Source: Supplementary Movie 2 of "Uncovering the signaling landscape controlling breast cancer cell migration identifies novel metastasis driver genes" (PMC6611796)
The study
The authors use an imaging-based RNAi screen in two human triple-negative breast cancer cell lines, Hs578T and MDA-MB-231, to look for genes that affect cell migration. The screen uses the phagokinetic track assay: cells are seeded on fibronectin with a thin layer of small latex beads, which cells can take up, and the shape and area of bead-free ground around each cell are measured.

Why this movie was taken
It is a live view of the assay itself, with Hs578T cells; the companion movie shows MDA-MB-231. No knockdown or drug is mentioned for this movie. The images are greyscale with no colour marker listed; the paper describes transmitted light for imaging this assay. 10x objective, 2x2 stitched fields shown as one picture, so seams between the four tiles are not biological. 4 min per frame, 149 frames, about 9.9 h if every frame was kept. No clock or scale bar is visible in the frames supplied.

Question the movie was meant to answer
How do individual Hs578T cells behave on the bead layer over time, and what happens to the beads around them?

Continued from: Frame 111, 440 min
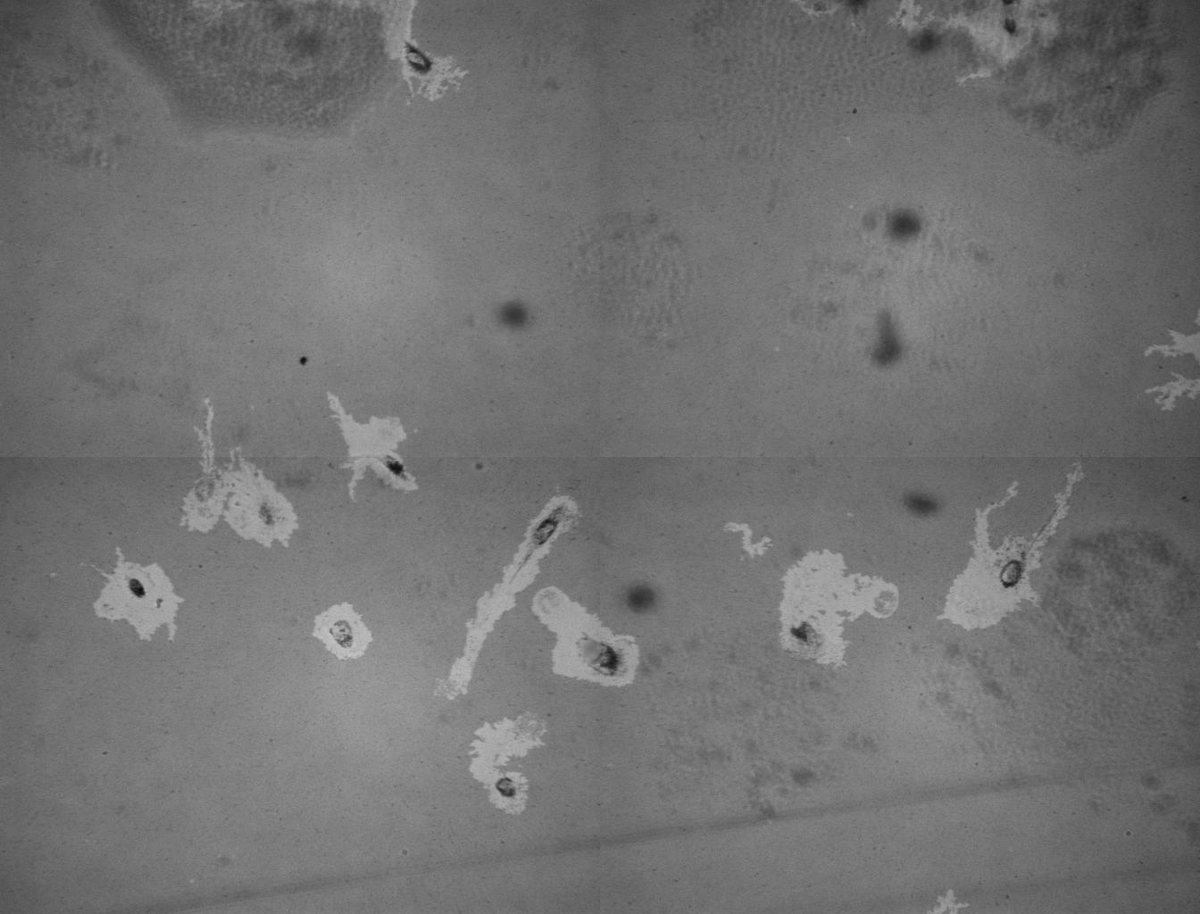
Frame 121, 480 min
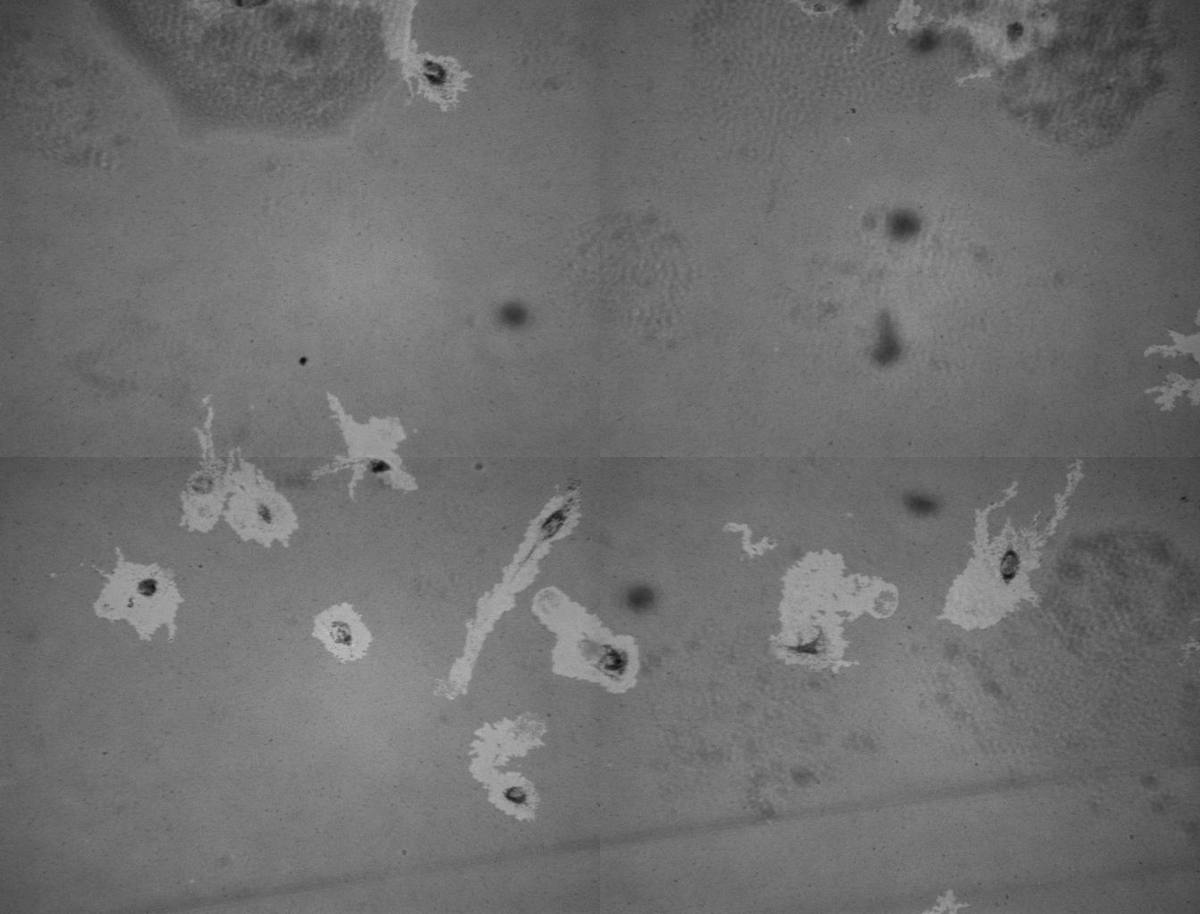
The armed Hs578T cell changes direction again: its body backs out of the lower arm toward the junction while a thin branch clears beads on the opposite side, visible by 460 min and longer by 480 min. A new actin-driven protrusion probably gains adhesion there as the lower-arm adhesions release, so the earlier backward steps now look like the start of redirection.

The new daughters separate fully. The outer one leaves across the frame edge by 452 min, which is why only one body remains. The inner one stays compact as it moves inward over the mother's bare ground, then widens by about a third between 452 and 480 min, the respreading expected when a cell regains adhesion after division.

The elongated cell instead renews a narrow probe along its existing axis, its body following, so blunting of the tip did not end its persistence. The lowest central and upper-left edge cells also advance, the latter widening its front. The left member of the right-hand couple stretches sideways into points along its lower margin, while the leftmost cell slides mainly across ground already bare, motion that cleared area would under-record. The round-collared cell remains unpolarised.

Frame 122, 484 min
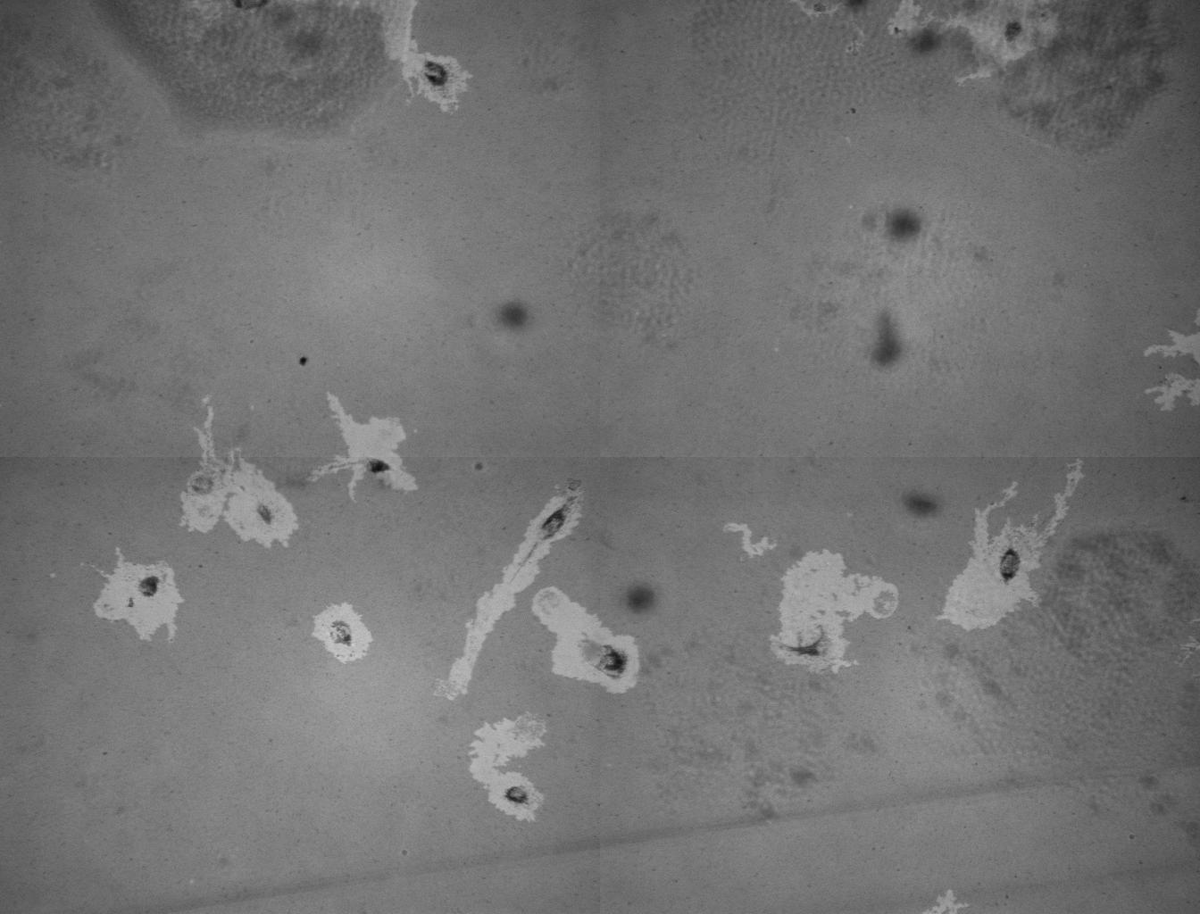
The Hs578T cells mostly hold position over these four minutes, with small advances at established fronts. The leftmost cell clears the most: its collar widens on the side toward which its body has been sliding, as if the margin there has begun stripping again. The armed cell's new thin branch may reach slightly farther into the beads, but its body stays by the junction. This fits an actin-driven probe that has not yet gained enough adhesion for contraction to pull the body after it, so its redirection is still unsettled.

The elongated cell shows the other end of the cycle. A thin dark strand trails from its body down the centre of the bare track, probably a stretched tail still held by rear adhesions. It keeps about the same length here. Its leading tip has reached a small dark patch that already marked the bead layer there hours earlier, so the probe has met this material rather than carried it along. The lowest central cell nudges its margin outward on the side away from its track. The left member of the right-hand couple keeps its lower points, and the round-collared cell remains unpolarised.

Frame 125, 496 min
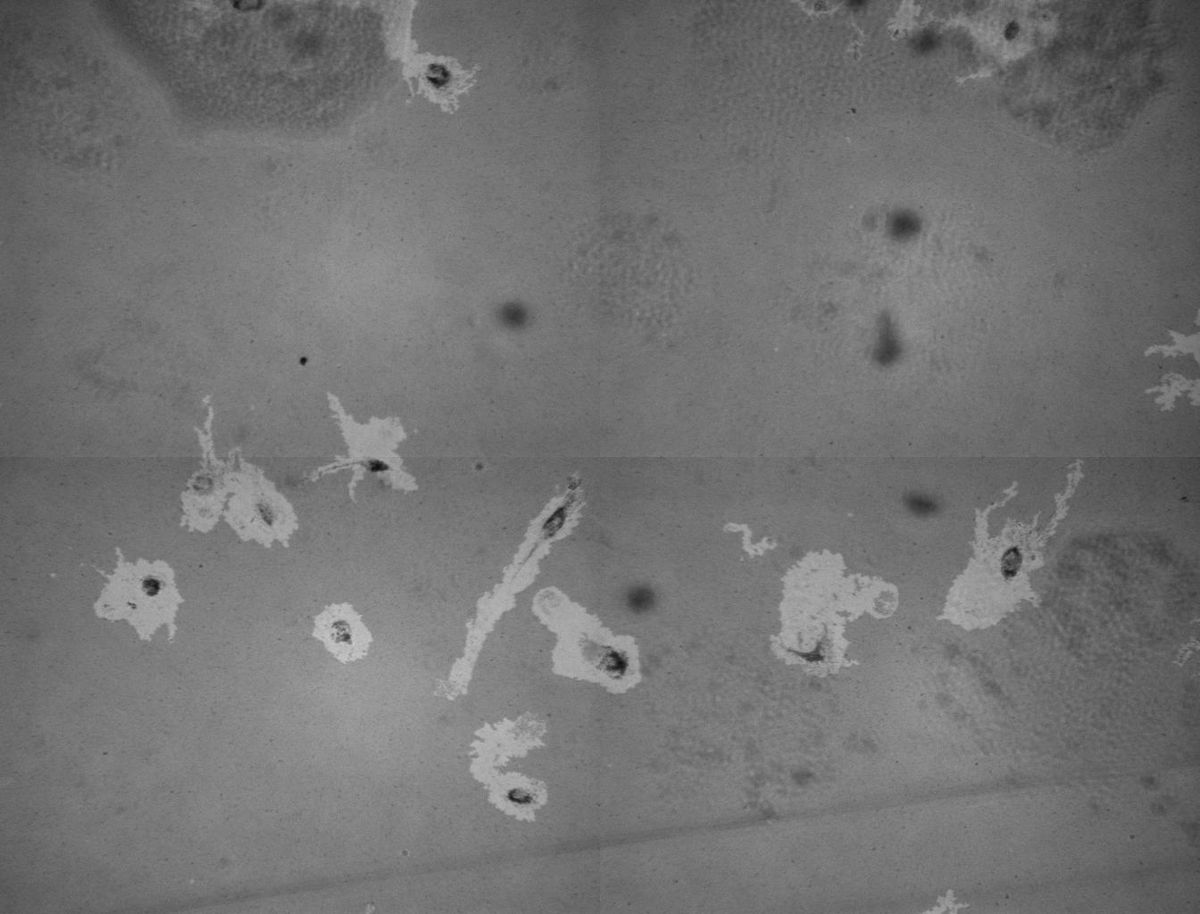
The Hs578T cells are extending fronts by fine probing in some cells and broad advance in others. The left member of the right-hand couple pushes its lower margin farther into the beads, and its dark, crescent-shaped body settles toward that edge. The sideways stretch seen earlier now looks like a body spread along a wide front, probably held by actin growth and adhesion along much of that margin.

The upper-left edge cell instead sends several thin fingers into the beads on its leading side while its body barely moves. These clear fine, separate notches, as expected if filopodia-like extensions lead and lamella fills the gaps later. The elongated cell's narrow tip also creeps ahead of an almost stationary body. The lowest central cell stretches sideways as its margin advances.

The leftmost cell clears smooth, rounded lobes along its upper margin while its body stays compact behind them, more like broad lamella than thin probes. The armed cell's body stays by the junction, so its redirection remains unsettled, and the round-collared cell remains unpolarised.

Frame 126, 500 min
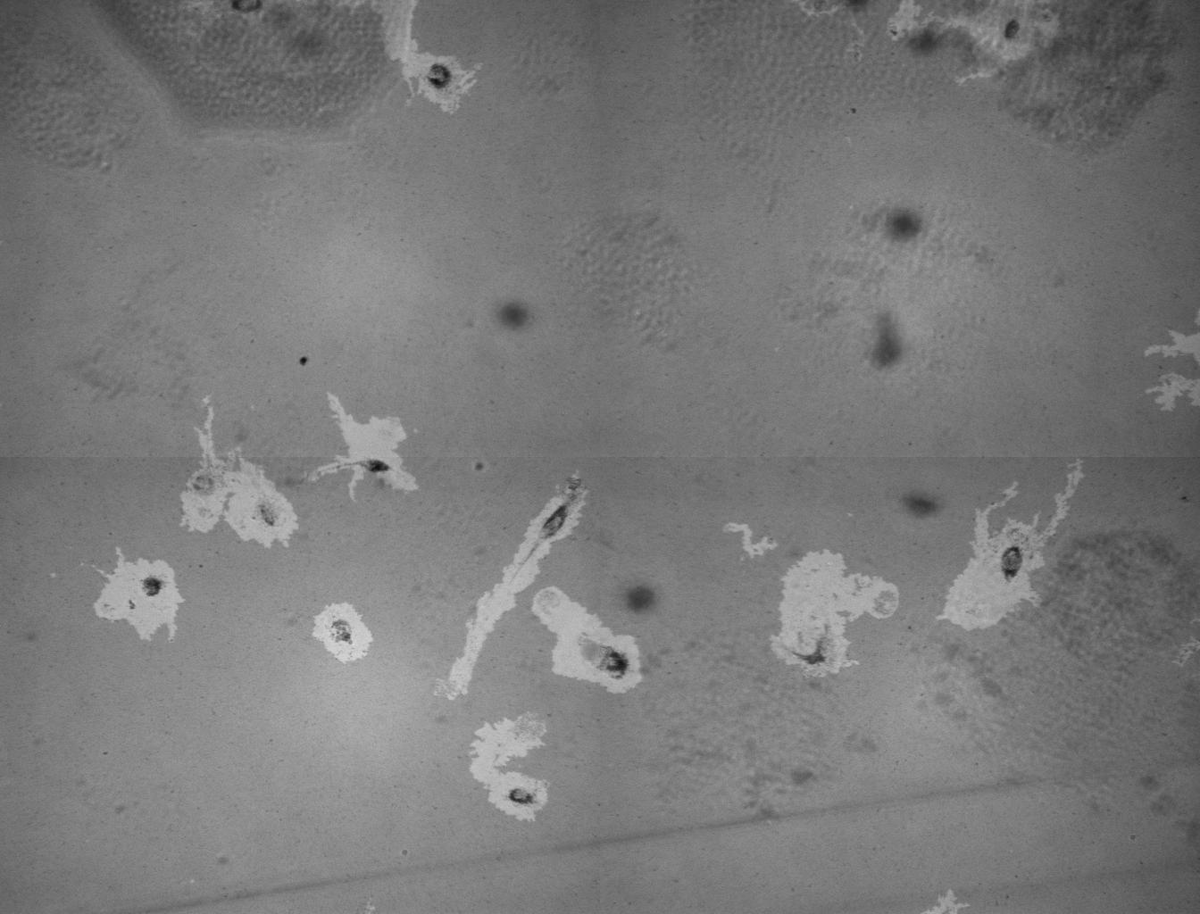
The Hs578T cells make almost no net progress over these four minutes: cleared outlines stay nearly the same, and the small changes are in cell bodies. In the left member of the right-hand couple, the dark crescent draws up into a more central wedge while the lower margin stays put. Brief actomyosin contraction or bead cargo shifting within the cell could explain this. The same cell gathered and loosened earlier, so it need not signal another turn.

The armed cell remains stretched beside the junction, with a thin dark strand running into its newer branch and a shorter taper toward the lower arm. The newer branch therefore probably still holds a living process, unlike the empty older arms, and opposing adhesions may be keeping the body between the two.

The leftmost cell stays rounded, with a small dark clump apart from it on bare ground. This clump came from outside: it moved in over the bead layer between about 348 and 424 min without leaving a visible track, so it is probably debris or a bead aggregate and not something the cell shed. The elongated and upper-left edge cells show little measurable advance, and the round-collared cell remains unpolarised.

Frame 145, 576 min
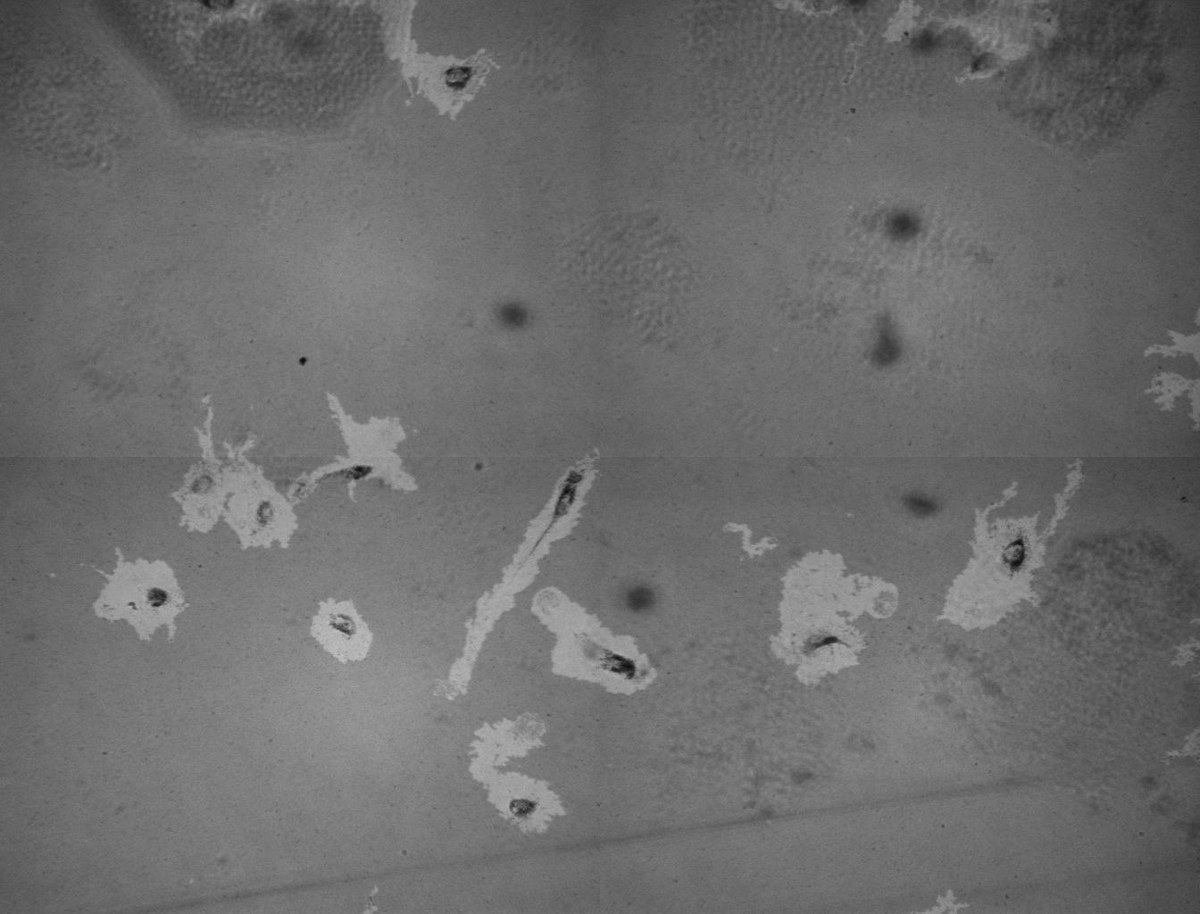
The armed Hs578T cell's redirection now resolves toward the newer branch. Its process lengthens and, by about 556-564 min, clears a ragged patch beside the pair's ground. The body follows by 576 min, stretching into the branch's base while its lower arm stays bare. Adhesion at the new tip probably now bears enough contractile load to pull the body; whether the process touches the neighbouring cell is unclear.

The elongated cell still advances along its original axis, with a thin strand trailing behind its body, supporting a stretched tail that releases slowly. The dark patch its tip had reached darkens and is overtaken by the advancing cell, as if the material is gathered. The broad-fronted cell lengthens and its front narrows to a point, so broad and pointed fronts can be states of one cell. The upper-left edge cell moves toward its fingers as ground between them clears, consistent with lamella filling in. The left member of the right-hand couple clears a new lower lobe, then its body draws back into a thin band across its path.

The daughter left in view at the upper-right edge becomes long and narrow by 516 min and crawls across its mother's bare ground to an old thin clearing, so it is polarised and motile within about 80 min of separating. The round-collared cell reshapes its body but stays in place.

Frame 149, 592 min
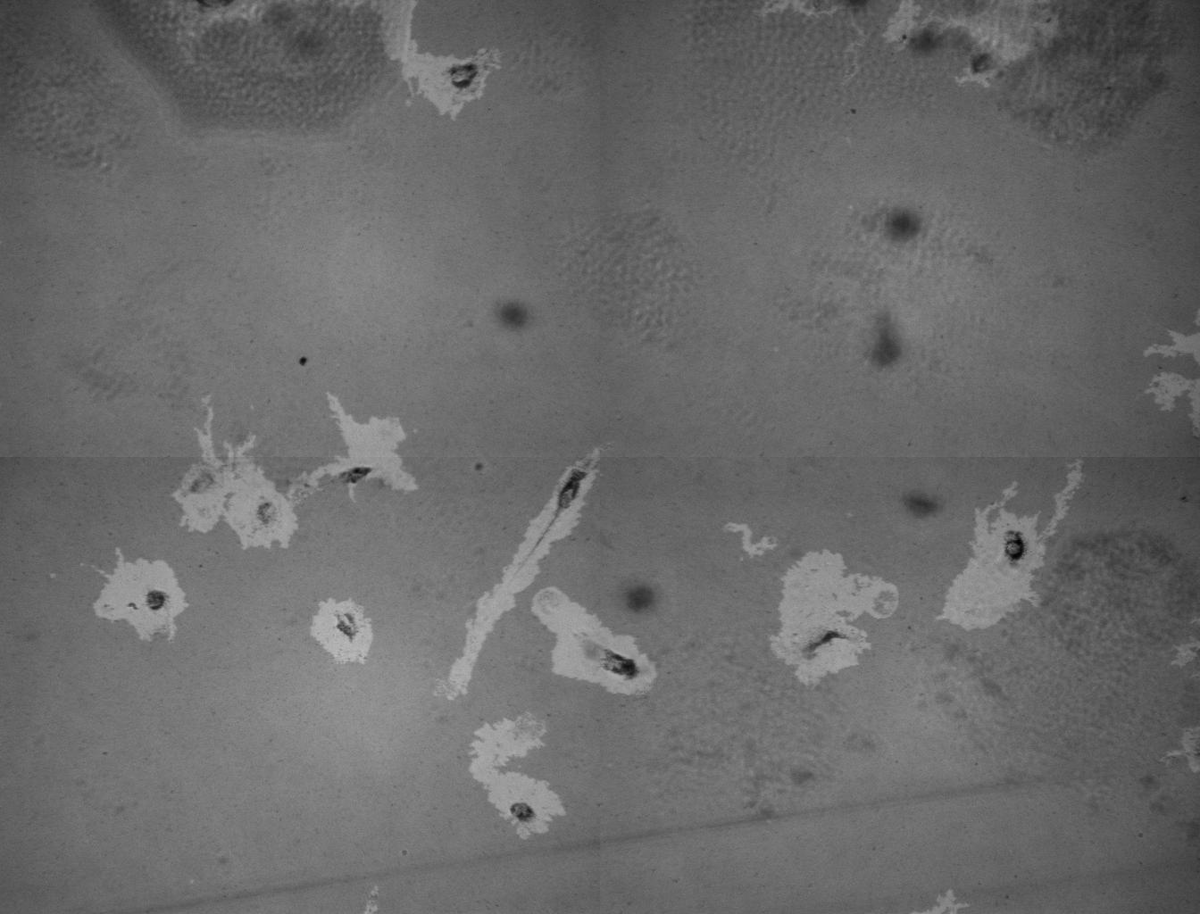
The Hs578T cells end the recording still active, though over these 16 minutes bodies reshape more than cleared ground grows. The rightmost collared cell draws into a more compact, darker form and edges toward the base of its branches over ground already bare, with dark granules gathered beside it. Cortical contraction with bead cargo carried along is likely; early rounding for division cannot be excluded.

The left member of the right-hand couple stays drawn into a thin band across its path while one side of its margin clears a little more, so contraction and protrusion can proceed together in one cell. The daughter at the upper-right edge strips a little fresh ground beside the old thin clearing, so it is extending a record its mother began, and one track now belongs to two generations. The elongated cell's tip and body creep on along their axis, the lowest central cell advances slightly, and the upper-left edge cell moves toward its fingers.

The armed cell barely shifts, so its commitment to the newer branch remains incomplete. The round-collared cell reshapes inside an almost unchanged clearing. Together, these cells leave distinct records of directional travel, repeated turning and local probing, but the bare ground misses movement over cleared areas.

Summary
Hs578T cells attach to fibronectin, spread, and strip beads wherever their margins reach; the bare ground stays bare and records their activity. Integrin adhesion, actin-driven protrusion and actomyosin contraction probably power this, though none is visible here. At 0 min some cells had narrow collars and others none. Attachment was staggered: the lone smooth cell began clearing at 40-56 min, and one of the pair spread only from about 140 min. By 92 min five cells had left their starting spots. They then diverged. The elongated cell held one axis to 592 min, travelling about five stretched body lengths. The armed cell entered one arm by 256 min, retreated by 324 min, re-entered by 424 min, then turned into a new branch by 576 min. The rightmost collared cell probed with two branches, and its body followed one of them, mostly between 340 and 430 min. The left member of the right-hand couple turned repeatedly. The round-collared cell never polarised. One cell divided: the upper-right edge cell was round from 376 to 412 min, pinched in two by 420 min and separated by 440 min. One daughter left the field; the other respread and was crawling by 516-548 min.

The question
The movie answers the first half clearly: neighbouring cells on the same substrate behave very differently. Comparing 0, 204, 356 and 592 min shows one long directional track, repeated turning, branched probing and nearly stationary clearing. For the beads, the answer is partial. They disappear from ground the cells reach, and ground cleared by 280 min had not refilled at 592 min; dark granules on or near bodies suggest that cells gather them. Single beads are unresolved, so uptake, surface carriage and pushing aside cannot be separated. The record also has limits: travel over bare ground adds nothing, probes clear ground without body travel, the pair's clearings merge by 280 min, and a daughter adds to its mother's track. This is one field without a perturbation.

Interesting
First, vacated starting sites keep a grainy, body-sized disc, still visible at 592 min beside the right-hand couple and central group. Beads trapped under the landing cell may escape stripping, implying that active margins do most of the clearing. I am moderately confident; deposited cell material is an alternative. It is not universal: at least one crawling MDA-MB-231 cell in the companion movie leaves a clean start. Fluorescent beads with a membrane dye, imaged by confocal, would distinguish them.

Second, a narrow wavy track beside the right-hand couple lengthens from about 108 to 480 min with no cell-sized body. A small object, about half as wide as a rounded cell, sits at its starting point from 0 min and a similar small ring leads its growing tip, so a motile cell fragment is likely. Confidence is moderate; nuclear and membrane dyes would test it.

Third, thin probes often precede body movement, yet some are abandoned. Adhesion strength and contraction may select the winner. The sequence is well supported, the mechanism is a guess. Imaging paxillin and actin while lowering myosin activity or fibronectin density should show whether adhesion maturation predicts which probe the body follows.

